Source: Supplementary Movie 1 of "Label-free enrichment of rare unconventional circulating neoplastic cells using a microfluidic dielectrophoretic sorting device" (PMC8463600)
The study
The authors build a flow chamber over V-shaped interdigitated platinum electrodes on a silicon chip. An alternating field exerts DEP forces on cells as flow carries them along. They test beads, cell lines and human blood cells to look for settings that separate cell types without labels.

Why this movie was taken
It shows the device running. Human peripheral blood mononuclear cells (PBMCs) in low-conductivity buffer are sorted at 13 MHz and a constant 9 Vpp; the donor is not stated. The sample enters centrally between two sheath flows, and liquid is withdrawn through one centre and two side outlets. Single greyscale view, apparently without fluorescence; cells are small dark spots. Bright V-shaped stripes are electrodes (designed width and spacing 35 µm; chamber 2 mm wide, 25 µm high). The bright rectangles are not identified. Flow direction, position along the chamber, frame interval and scale bar are not given.

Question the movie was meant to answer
How do PBMCs move and distribute across the chamber during a sorting run at this setting?

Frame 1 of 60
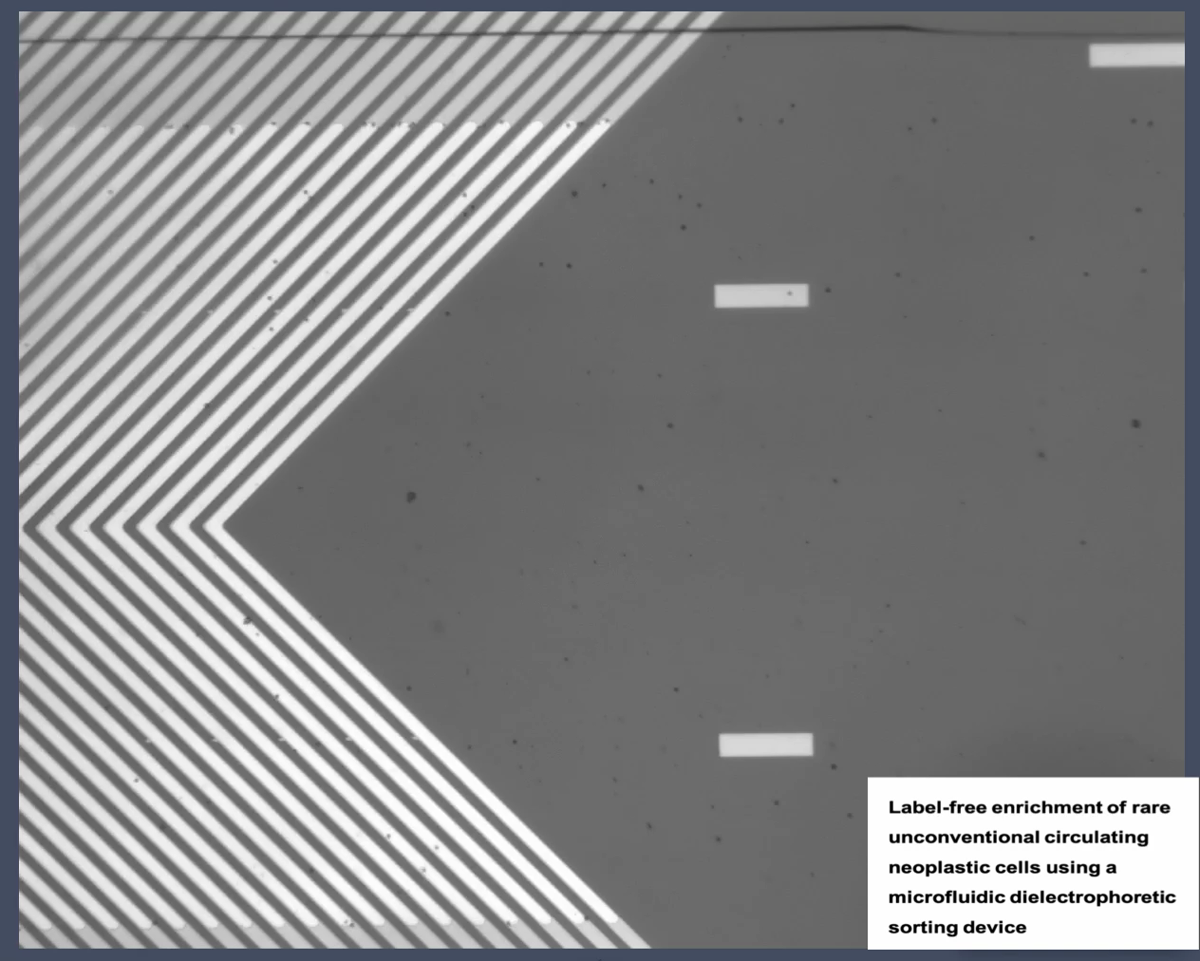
Human PBMCs, mainly lymphocytes and monocytes, are the living part of this system, suspended in low-conductivity buffer within a shallow chamber. At low frequencies, a cell's thin plasma membrane insulates its interior. At 13 MHz the field largely passes through the membrane, so the ion-rich cytoplasm and the nucleus strongly influence polarisation. In comparable buffers, viable leukocytes at such frequencies are usually more polarisable than the medium and are drawn toward strong field at electrode edges (positive DEP). The force scales roughly with cell volume, while drag scales with radius, so larger cells should deviate more from the flow. On slanted electrodes, attraction combined with drag can steer cells sideways, and the run tests where this mixed population ends up.

PBMCs are already spread across much of the chamber, over the V-shaped array and the electrode-free area beside its end. They are not confined to a central stream: many line up along one lateral boundary, a thinner row follows the opposite one, and few occupy the midline over the array. Both rows lie where the electrodes change brightness, so these boundaries are probably the chamber walls. That pattern could reflect lateral deflection, but also adhesion or earlier loading. A few larger dark bodies may be clumps or debris. One still cannot show which cells are moving, the flow direction or whether DEP caused this distribution.

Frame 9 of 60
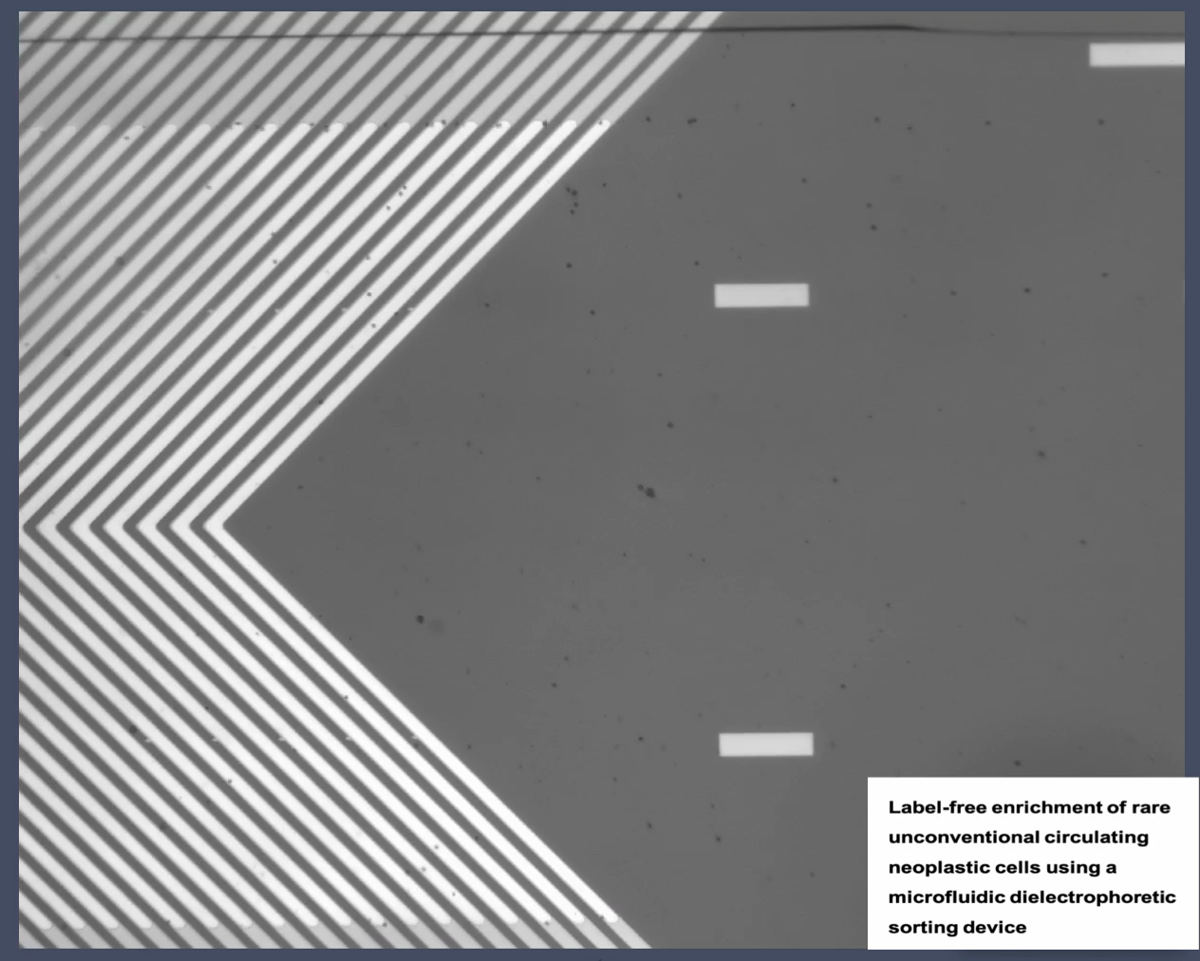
The flow is carrying PBMCs out of the V-shaped array into the electrode-free region, so this end is probably downstream and the electrode arms fan outward along the flow. Cells leave the array nearly parallel to the chamber's long axis, but not exactly. Measured against the chamber walls, small cells over the electrodes creep outward by about 3% of their path in one half and 2% in the other, whereas cells beyond the electrodes do not. This mirrored drift fits weak V-shaped steering; related chevrons pointing the other way gather cells centrally (PMC6853802). Most of the existing spread must still have arisen upstream.

Traced cells over the electrodes cover only about two-thirds of the distance covered by some cells beyond them. Positive DEP could produce this by pulling cells toward the floor, where flow is slow and electrode edges resist their advance. Settling or different heights in the flow could do the same. A large dark body, perhaps a clump, outruns the traced array cells along the midline.

Some spots stay put off the array, so they are probably adhered cells or surface debris. The lateral row, by contrast, includes cells that move along the boundary and continue past the array, which weakens adhesion as its sole explanation.

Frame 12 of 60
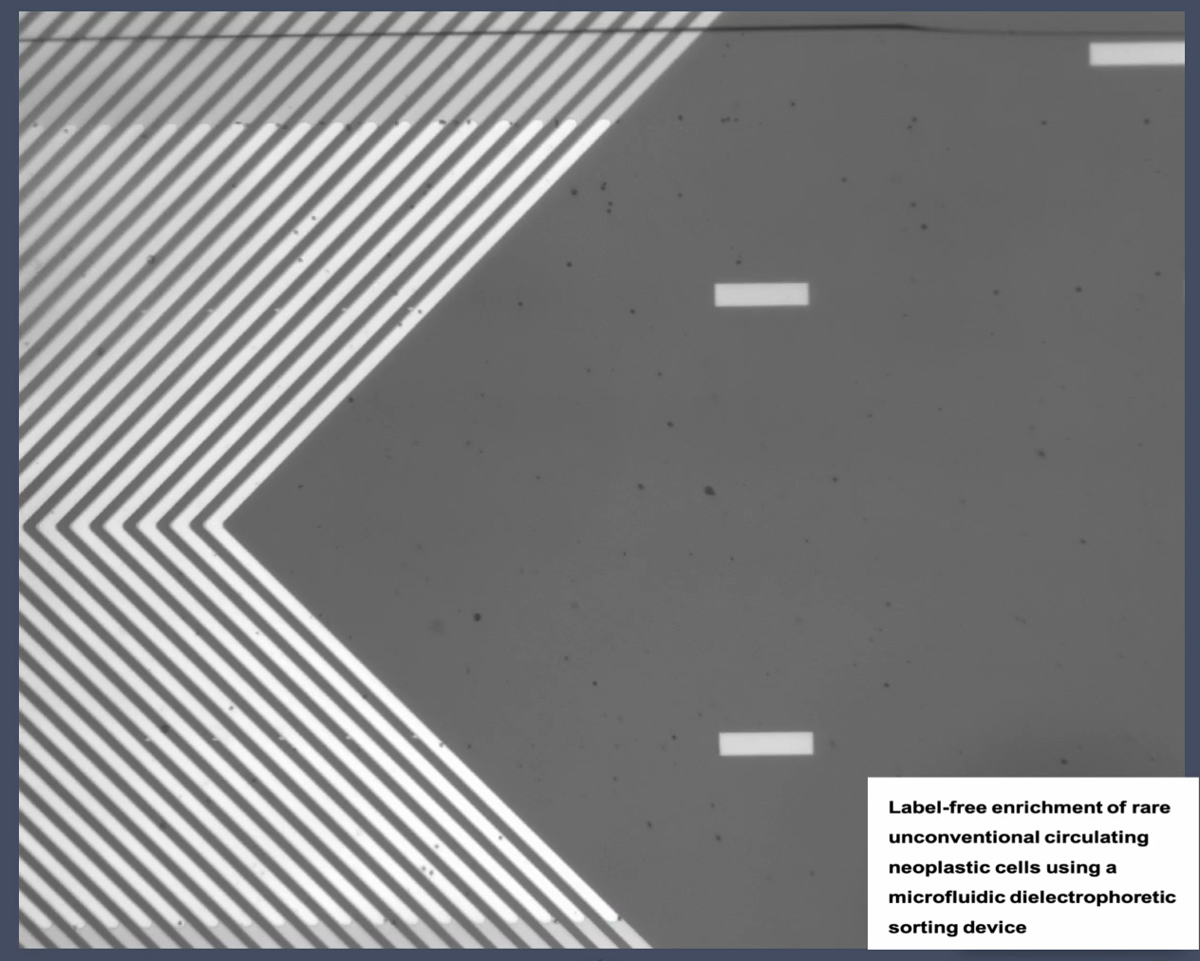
The flow keeps carrying PBMCs straight downstream, and cells seem to speed up after they leave the electrodes. Several cells at or just past the array edge move only about two-thirds as far as many cells farther downstream. If positive DEP had held them near the slow-moving floor, release from the field could let hydrodynamic lift return them to faster layers. A changing chamber cross-section, or cells already travelling at different heights, could also explain this; neighbouring cells far downstream still differ in speed. The cells advance only one step here, too short to reveal a sideways drift of a few percent, so their straightness does not exclude weak steering.

The large midline body has moved away from a smaller spot that stayed put, so their earlier contact was a passing overlap and not evidence of a clump. It and another large dark body are among the fastest, suggesting that they ride nearer mid-height. Similarly, a small group of cells passes a fixed spot with its spacing nearly unchanged, showing no visible capture there. The stepwise advance probably reflects repeated video frames, not pulsed flow.

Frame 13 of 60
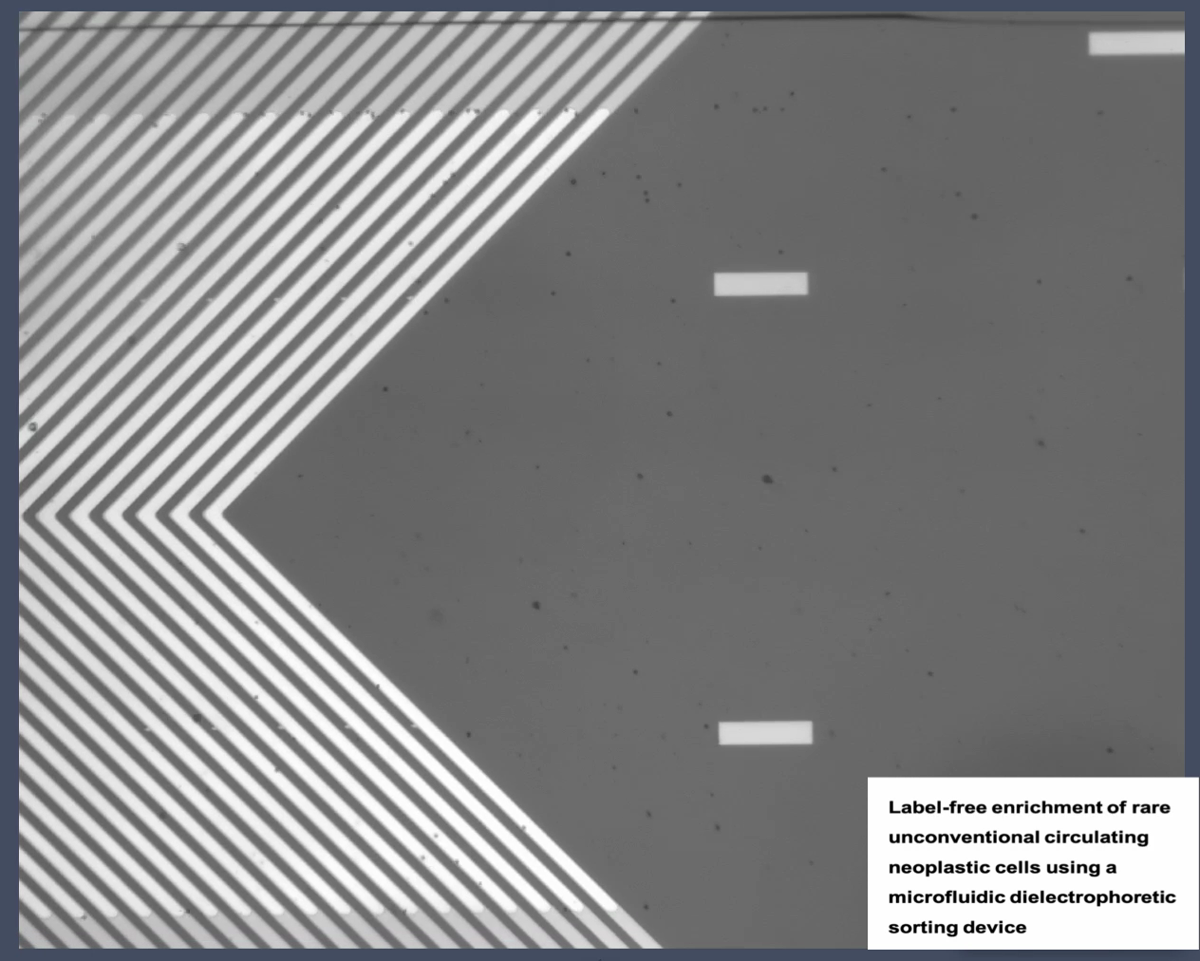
The flow carries PBMCs off the last electrodes without visible capture. Several cells near opposite lateral sides cross or clear the final strips and keep going, so any positive DEP here is too weak to hold them against drag, as continuous sorting requires. They advance only about half as far as the fastest smaller cells well downstream, while cells a little beyond the array are intermediate. This graded pattern fits recovery of speed after the electrodes, but differing heights or chamber geometry could still produce it.

The two large dark bodies past the array still lead, whereas the large bodies traced across this step over it move about half as far. Size alone therefore does not set speed.

The electrodes and fixed spots shift together, so the apparent sideways movement belongs to the view. With that removed, the cells advance by a single step, too short to show whether they are being steered. Several spots remain fixed, consistent with adhesion or surface debris.

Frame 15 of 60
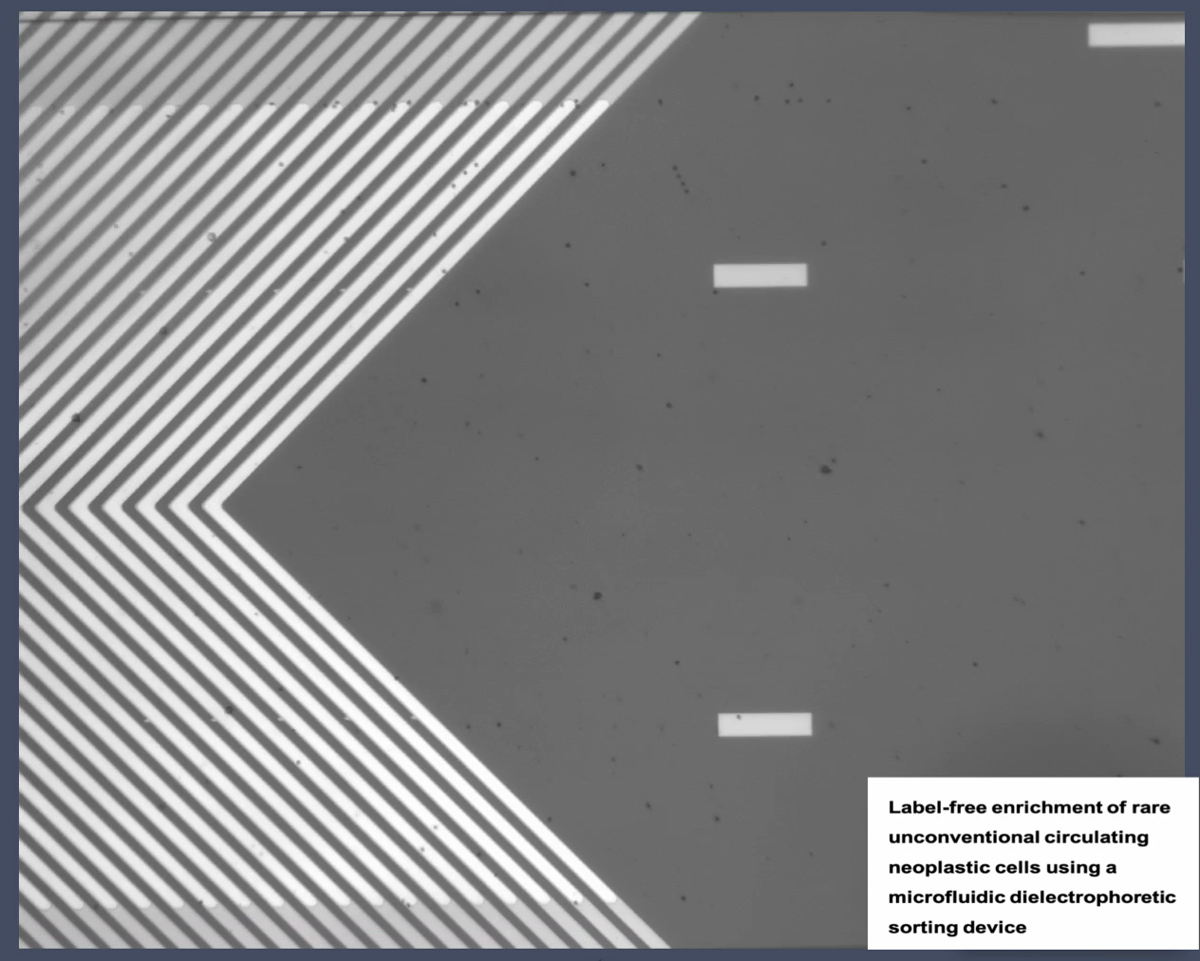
The flow is still clearing PBMCs from the array, and the slowest traced cells are those crossing the electrodes. One cell reaches the outer edge of the last strip after moving only about half as far as cells a short way downstream, whereas several others just past the edge are intermediate. The brief retardation fits attraction to an electrode edge, where positive DEP is strongest, but low height in the flow remains possible. No traced cell is captured there.

Three small cells drift off together, slanted across the flow, with little change in spacing. A fourth spot seems to extend their line, but it is one of the fixed ones, which they happen to be passing. Field-polarised cells can form chains through dipole attraction, but these are visibly separate, so similar release times and heights are an equally good guess.

One large body over the array near the midline moves about seven-tenths as far as the two leaders, while others there manage about half. Bodies of similar size thus travel at different speeds, probably because their heights differ. Over so short a step, a weak sideways drift would not be detectable.

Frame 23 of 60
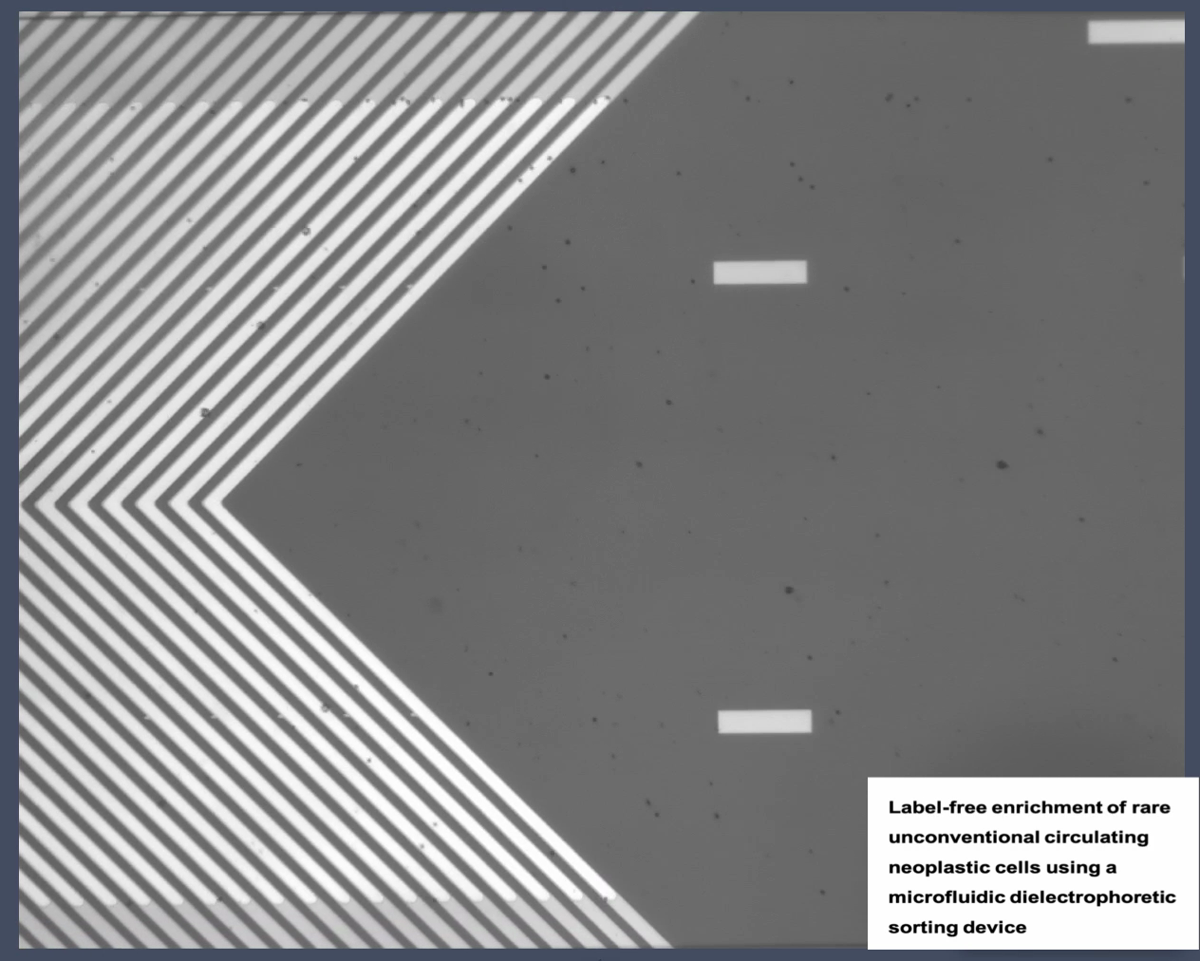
The flow is pulling apart the slanted row of three small cells downstream of the array, so no persistent dipole chain holds them together. The leading cell, nearest the midline, has moved farther than the last, and the row's length along the flow has grown by about two-thirds. Different heights, or slower flow nearer the side, could stretch it.

Over the array, three other small cells advance together to the last strips, lined up roughly along an electrode. They cover only a little over half the row's distance, which fits weak attraction to electrode edges without capture, though low height remains possible.

Large bodies over the array outrun these three, the midline one most. Stronger positive DEP on larger cells alone would not predict this. Their centres probably ride higher in the flow, or some may be clumps or debris with different polarisability. Small cells over the electrodes edge outward by about 4% of their path in one half and 1–2% in the other, while cells beyond the array do not. That fits weak steering by the outward-fanning arms.

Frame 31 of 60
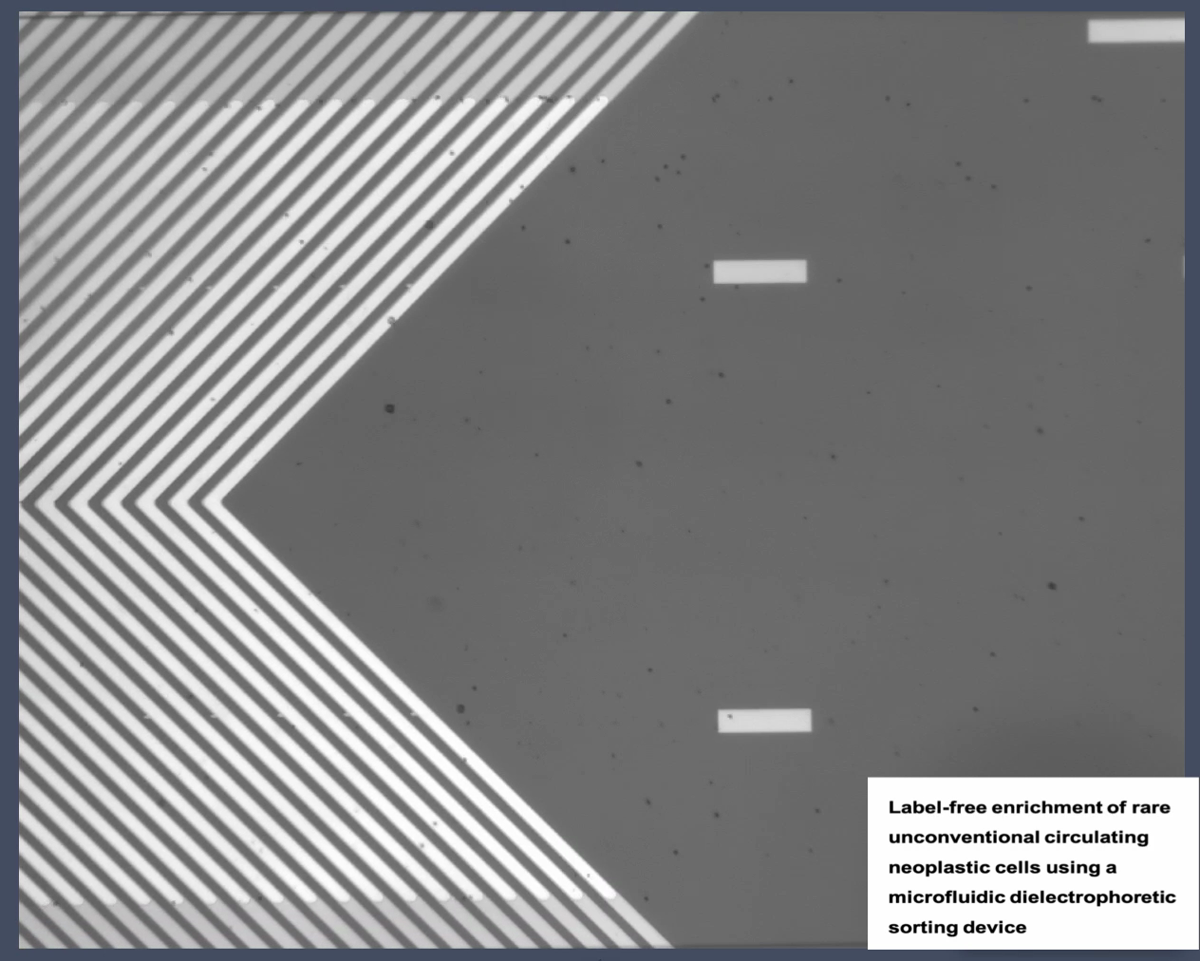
The flow carries the midline large body off the electrodes, and it speeds up as it leaves: its final step is about a quarter to a third longer than those over the array. Another large body, in the opposite half, also clears its last strip and lengthens its step by about a fifth. A neighbour level with the midline body along the chamber, but still over the slanted strips, keeps a steady pace. That weakens a simple change in chamber cross-section as the cause. It fits release from positive DEP, perhaps with a return to faster layers, although flow may still differ across the width.

The three small cells clear the array in nearly unchanged formation and pass a fixed spot without sticking. They now cover about three-quarters of the downstream row's distance, up from a little over half, while two followers over the electrodes travel more slowly. The row keeps stretching, with its cell nearest the midline leading. Small cells over the array drift outward by about 3% of their path in both halves, but only two could be followed in the sparser half. Large bodies drift less consistently, so steering is weak and not clearly stronger on bigger bodies.

